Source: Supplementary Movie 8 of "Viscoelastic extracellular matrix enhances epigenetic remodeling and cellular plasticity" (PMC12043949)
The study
The authors grow primary fibroblasts from adult mouse ears on alginate hydrogels carrying RGD adhesion peptides. Gel stiffness and stress relaxation (how quickly a gel relaxes stress under constant deformation) are tuned separately, and the authors test how these properties affect the nucleus, chromatin and cell reprogramming.

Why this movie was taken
It is one of a set of live recordings of the nuclear lamina on 2-kPa gels that are elastic, slow-relaxing or fast-relaxing, two movies per gel type. This is the second fast-relaxing example (ionically crosslinked gel, stress relaxation half time about 200 s). The fibroblasts express GFP-tagged wild-type lamin A from a retroviral vector; green shows lamin A, a component of the nuclear lamina. Single panel with one nucleus, time-lapse fluorescence microscopy. There are 7 frames; the printed clock runs from 0 to 30 min, which would be 5 min apart if evenly spaced. Scale bar 5 µm.

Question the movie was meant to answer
What do the shape and lamin A pattern of the nucleus do over time on this gel, if anything?

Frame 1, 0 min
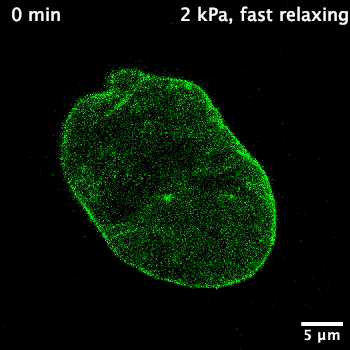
The lamina of this fibroblast nucleus is a mesh of intermediate filaments lining the inner nuclear membrane, and GFP-lamin A marks both that mesh and a mobile pool in the nucleoplasm. In other cells, A-type lamins stiffen the nucleus and anchor heterochromatin, while LINC complexes connect the lamina to actin, microtubules and vimentin. Cell pulling on the matrix through RGD-bound integrins can therefore load the nuclear surface. Here the ionic crosslinks of the gel can unbind and rearrange, so stress halves in about 200 s. The 30-minute recording spans many such times and asks whether the envelope holds its shape or keeps remodelling.

At the start the nucleus is large, roughly 30 by 21 µm, and already irregular. Lamin A forms a continuous rim, uneven in intensity, with a dimmer, grainy signal inside. At one end a lobe about 4 µm wide bulges out beside a notch, and a short lamin-rich streak runs inward from its base, probably a fold of the envelope. One long flank is slightly indented, suggesting local pressure or a slack envelope. The bright interior spot could be an invagination tip or a lamin aggregate, which overexpression can also cause. The lobe retains a lamin A rim, but that alone does not show it is intact: in other cells, loss of lamin B1 marks ruptured blebs more reliably than lamin A/C does (PMC12669966). A single frame cannot show whether these deformations are stable.

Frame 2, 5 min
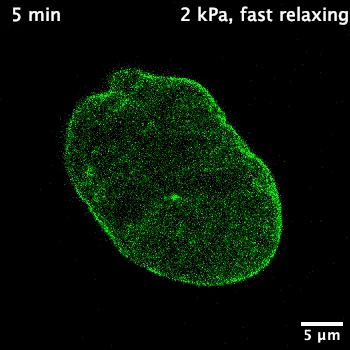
The nucleus holds its form over these 5 min, about one and a half stress half-times of the gel, and mostly moves as one body. The opposite flank, the broad end and the bright interior spot all shift by roughly 0.5-0.8 µm in the same direction, which could be stage drift or movement of the nucleus. With that motion discounted, most of the envelope lies within about 0.1 µm of where it was. The dent on the long flank, about 0.2 µm deep, looks a little crisper, like a small kink, but the change is too slight to show that it deepened. An actin or microtubule bundle pressing there, or slack envelope buckling, could hold it; neither is labelled.

The spot persists, as a stable invagination or aggregate would. The lobe and its notch also persist and the lobe stands out as far as before. The lamin-rich streak at their base has dimmed by about a quarter into a diffuse patch, so the fold has probably flattened or tilted out of the optical section. The broader lamin A band along the shoulder below the kink may likewise be tilted envelope rather than added lamin.

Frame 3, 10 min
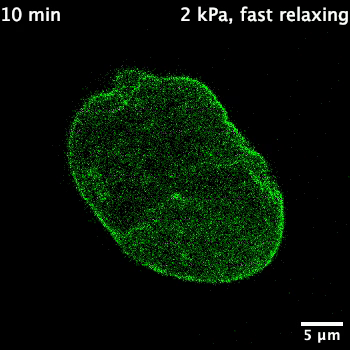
The lamina is folding along the long flank, the first clear sign that this envelope is slack enough to buckle within minutes. The kink persists, but the main change has moved to the shoulder below it. There the single broad lamin A band has split into a faint outer rim and a brighter line about 1-1.5 µm inside it, with another faint line running inward. The envelope has probably creased or overlapped here, so the section cuts it twice; a small lamin-poor bulge would look similar. Cytoskeletal pressure or a drop in envelope tension could drive it, but neither is measured.

At the lobe, a lamin-rich line again marks the base, so the earlier fold probably tilted out of the section rather than flattening. The lobe's own rim is faint. The opposite flank and broad end have moved inward by about 0.5 µm while the kink barely moved, so the section is slightly smaller, through deformation or a tilt in focus. The interior spot stays put but is more diffuse.

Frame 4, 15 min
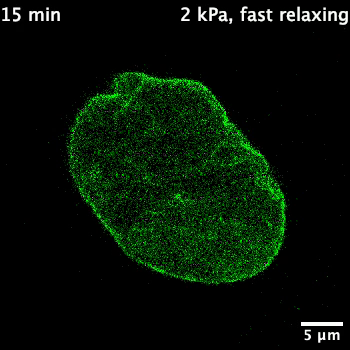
The envelope's large deformations are holding while its finer creases keep shifting, so this lamina looks pliable locally but stable in overall form. The dent at the kink has stayed about 0.2 µm deep for 15 min, more than four stress half-times of the gel. A set crease could do this, but so could a cytoskeletal bundle in a cell that keeps pulling, so its persistence does not report how the gel relaxes. Just below it the sharp lamin A rim has become a broad, diffuse band, probably because the envelope there now slopes through the section. On the shoulder the inner line is shorter, and the outer rim now steps inward where the two meet, as if the crease were partly opening or shifting.

The lobe again has a clear lamin A rim, so its faintness at 10 min was probably focus or tilt rather than lamina loss, and the notch beside it is sharper. The lobe end, kink and broad end moved 0.1-0.4 µm in roughly the same direction, mostly drift. The interior spot persists.

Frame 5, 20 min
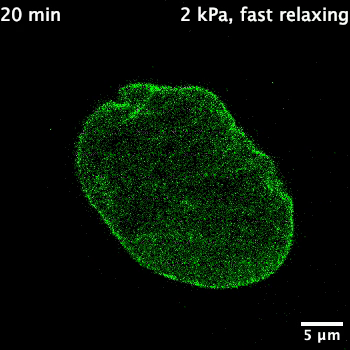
The nucleus mostly moves as one body, its largest displacement so far, while the lamina keeps its main folds. The lobe, kink, broad end and interior spot all shift about 1.1-1.6 µm in the same general direction, so the deformations travel with the envelope. The nucleus has also turned by about 3° in the section since the start. Stage drift could carry it sideways but would not turn it, so the cell or its cytoskeleton probably contributes, although a tilt could add to the apparent turn. The lobe end moves about 0.5 µm more than the broad end, leaving the section slightly shorter, through mild compression or a change in tilt.

Along the long flank, the folds broadly keep their places on the moving envelope. The original kink looks shallower. A second slight bend about 4 µm along it, already there at 15 min, now carries a crisp lamin A rim, and the small bulge and notch lie beyond. Several bends keeping their spacing fit an envelope buckled at more than one point, or several cytoskeletal contacts, better than one fold travelling along the flank. At the lobe base the lamin A streak is brighter, as if the fold now lies better in the section or has deepened. The interior spot has faded to little above its surroundings, through focus or a real change in the structure.

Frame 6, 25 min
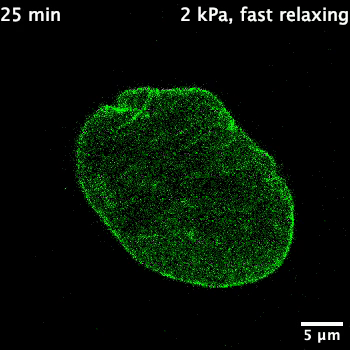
The envelope is folding more tightly at the base of the lobe while the nucleus turns by a further 1-2° with almost no net displacement. The diffuse lamin A streak has resolved into thin lines: one continues inward from the notch, another runs about 2.5 µm in from the outer rim to meet it, and a branch extends into the nuclear body. Together they nearly outline the lobe in this section, as an infolding or an overlap of lobe and main body would; sharper focus probably contributes. The lobe keeps a continuous rim and an interior signal like that of earlier frames, so nothing here reports a rupture, but lamin A alone could not exclude one, and one section cannot show whether the lobe is pinching off.

The lobe end has moved about 0.5 µm inward relative to the body and now projects only about 0.5 µm beyond the neighbouring rim, so local compression or tilt fits better than drift. On the long flank the dent at the original kink is nearly flat in outline while its lamin A is about a quarter brighter, perhaps a dent closing into a tight fold. The small bulge persists, with a clear notch beyond it. The original interior spot has faded into the background; a different spot, about 3.5 µm away toward the broad end, is now the brighter one.

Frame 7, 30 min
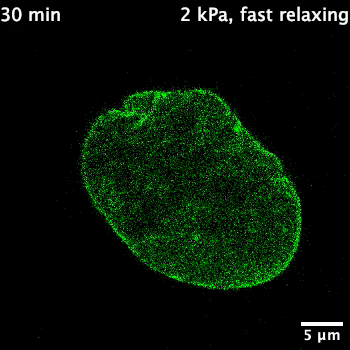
The nucleus again moves mainly as one body, carrying its folds with it. The lobe, kink, small bulge and opposite flank all shift about 0.7-0.9 µm in a similar direction, and the newer interior spot travels with them; the original spot has not returned. Since the start the nucleus has turned by about 5-6° in one sense, so stage drift cannot be the whole explanation; turning of the cell or of the nucleus inside it cannot be separated.

The fold at the lobe base has not deepened further. Its lamin A lines are broader and more broken, the branch into the nuclear body looks shorter, and a gap remains where they nearly met. The crease has probably relaxed slightly or tilted in the section, which weakens the idea that the lobe was pinching off. On the long flank, the lamin-rich kink, bulge and notch all persist.

Over 30 min, about nine stress half-times of the gel, this lamina keeps its ovoid form while its finer creases shift within minutes and the lobe sinks to about 0.4 µm beyond the neighbouring rim, as a slack, compliant envelope could. One nucleus cannot show that fast relaxation causes this; that needs the elastic and slow-relaxing movies.

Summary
The lamina bends under whatever load the cell puts on the nucleus, and GFP-lamin A shows where the envelope is smooth, folded or oblique to the section. This nucleus began irregular (0 min), with a lamin A-containing lobe at one end and a dent about 0.2 µm deep on the long flank. Its outline hardly changed by 5 min. The shoulder below the dent creased by 10 min and became a bulge and notch that lasted to 30 min. At the lobe base, lamin-rich lines strengthened and nearly enclosed the lobe at 25 min, then blurred by 30 min. The nucleus also moved about 3 µm, mostly in the 20 and 30 min steps, and turned about 5-6° in one sense. Its section lost about 4% of its area, mainly because the lobe sank by more than 1 µm relative to the body; its longest axis shortened by only about 0.7 µm. Compression or tilt could explain this. The lamina rim stayed broadly continuous. The original interior spot faded by 25 min, when another about 3.5 µm away became brighter. Slack envelope or cytoskeletal pressure could explain the folding; in other fibroblasts, excess lamina area is stored in folds and wrinkles that smooth out as the cell spreads (PMC10308086).

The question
Partly answered. The nucleus kept an overall ovoid form, while local parts of its envelope remodelled within 5-10 min. The frames at 10 and 15 min show the shoulder creasing; 20 and 25 min show the lobe sinking and its base lines strengthening; 30 min shows most folds persisting. Lamin A remained mainly at the rim, with a grainy interior and added bright lines at folds, which probably reflect overlapping or tilted envelope rather than new lamin. Focus and tilt limit the detail. The other lamin A movies of this study caution against crediting the gel. Nuclei on elastic and slow-relaxing gels also shift their folds within minutes, and with position and rotation removed, the two fast-relaxing nuclei changed their outlines least for their size (about 2-3% of mean radius, against 4-6% on elastic and 8-10% on slow-relaxing gels). With two movies per gel and single sections, this is a description and not a test, and no movie measures lamina tension.

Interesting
First, the lobe lost its prominence: it projected about 1 µm beyond the neighbouring rim at 0 min, 0.5 µm at 25 min and 0.4 µm at 30 min, as its base lines strengthened. The lobe may be folding against the main body. Confidence is moderate; z-stacks would separate this from tilt.

Second, folds gathered at the lobe end and one long flank, while the opposite flank and broad end stayed smooth. This could reflect uneven cytoskeletal load or regional lamina differences. The asymmetry is clear, its cause unknown. Imaging actin, microtubules and the centrosome, with acute drug or LINC disruption, would test it, and would also show whether the slow turn belongs to the nucleus or to the whole cell.

Third, a faint lamin A line near the smooth flank is clear at 0 and 10 min, and only weakly suggested later. It may be a shallow groove. Confidence is low; z-stacks with a membrane marker, plus endogenous lamin staining in uninfected cells, would check for a groove and for overexpression effects.

